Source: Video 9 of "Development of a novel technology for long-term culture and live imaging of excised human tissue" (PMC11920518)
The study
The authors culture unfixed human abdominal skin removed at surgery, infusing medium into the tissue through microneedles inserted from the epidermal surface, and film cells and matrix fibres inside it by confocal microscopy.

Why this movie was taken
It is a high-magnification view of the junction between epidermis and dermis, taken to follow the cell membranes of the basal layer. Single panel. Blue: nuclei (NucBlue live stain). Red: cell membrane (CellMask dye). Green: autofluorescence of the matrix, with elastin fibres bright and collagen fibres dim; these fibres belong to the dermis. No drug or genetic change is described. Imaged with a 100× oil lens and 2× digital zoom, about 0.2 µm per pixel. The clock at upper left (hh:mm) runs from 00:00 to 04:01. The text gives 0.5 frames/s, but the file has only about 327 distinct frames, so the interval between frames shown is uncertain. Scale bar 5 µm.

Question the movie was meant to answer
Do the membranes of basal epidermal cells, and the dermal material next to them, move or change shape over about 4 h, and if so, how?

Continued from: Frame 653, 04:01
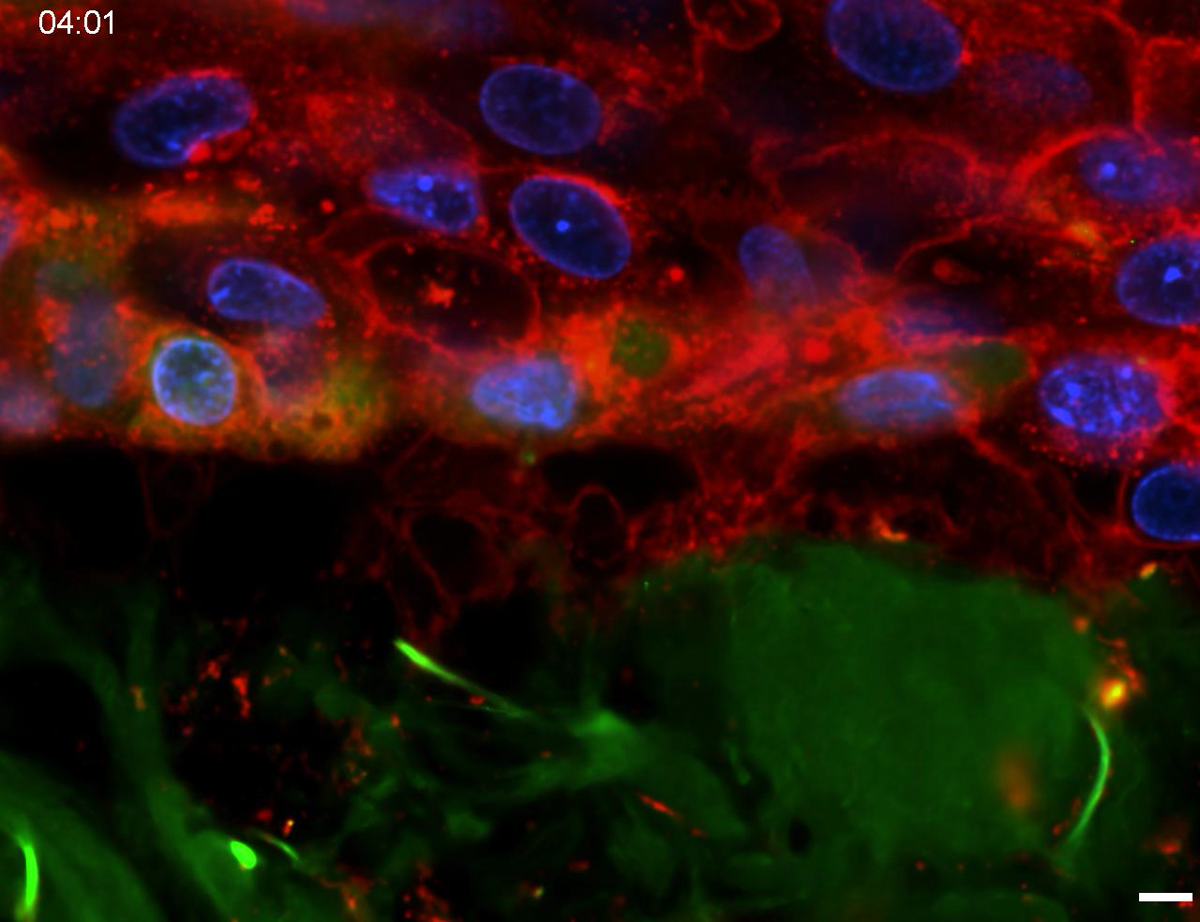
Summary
Basal keratinocytes renew the epidermis while anchored through the basement membrane to a dermis of collagen and elastin. Here their nuclei and upper borders stay almost still while their undersides are busy. CellMask-positive fingers appear from about 00:29 under cells near the branched elastin strand, pleated sheets follow, and from 01:49 similar ruffles spread to the central cells. They reach 3–7 µm into the gap and withdraw, often within about ten minutes. From 01:08 to 02:13 many folds travel from the tip toward the cell body at 0.3–1 µm/min, as in retrograde flow; later, extension and withdrawal are more nearly balanced.

Separately, the dermis advances. By 00:59 elastin had moved about 7–9 µm toward the basal layer and by 01:25 about 10–13 µm, including a jump at 01:07 that was probably slippage. The advance slowed, turned mostly sideways by 02:45, and slightly reversed by 04:01. Swelling with infused medium or relaxation after excision could drive it, but neither was measured. Most epidermal nuclei moved only 1–2 µm, although one basal nucleus drifted about 4 µm toward the dermis, more than my notes allowed. No nucleus in view visibly divided or fragmented.

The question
Yes: both move, in different ways. The basal membrane changes shape within minutes. In about seven minutes the fringe becomes a largely different pattern, while elastin, epidermal borders and nuclei stay nearly the same, even from 03:15 to 04:01 when the dermis has almost stopped. Focus drift alone cannot easily do that. Between 01:08 and 02:13 fast folds move cell-ward about two to four times as often as outward in most of the fringe, and faster than the rod's creep of roughly 0.1 µm/min. This supports retrograde flow, probably of actin-driven protrusions, but actin and myosin are not labelled, and membrane loosened from its anchorage might also flutter.

The dermis shifts as a slow, uneven mass, carrying a CellMask-positive, granule-bearing cell. Fibres and granules pass through focus throughout, so the slower changes in rounded outlines and pockets remain ambiguous. Full z-stacks, with an actin label and a myosin or Arp2/3 inhibitor, would separate the causes.

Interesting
Smooth membrane outlines, the clearest 6–7 µm wide, last from 00:00 to about 01:56 beside areas that ruffle. They may be stable blebs where adhesion is lost, or cells cut through their bases. Confidence is low to moderate; staining for collagen XVII, integrin β4 and laminin-332, with z-stacks, would test it.

Dim autofluorescent bodies, about 5 µm across, sit beside several basal nuclei and persist in place from 00:00 to 04:01. They could be pigment or lipofuscin clusters, engulfed material or poorly stained nuclei. I am sure they persist but not what they are; spectral imaging, a second DNA dye and melanosome or lysosome markers would help.

The dermal granules at 00:00 lie in a CellMask-positive cell, and those in its process kept their order as they rose around 01:06. It may be a macrophage storing pigment or lipofuscin, moderately likely; CD163 or CD68 staining, a melanin stain and tryptase to exclude a mast cell would test this.

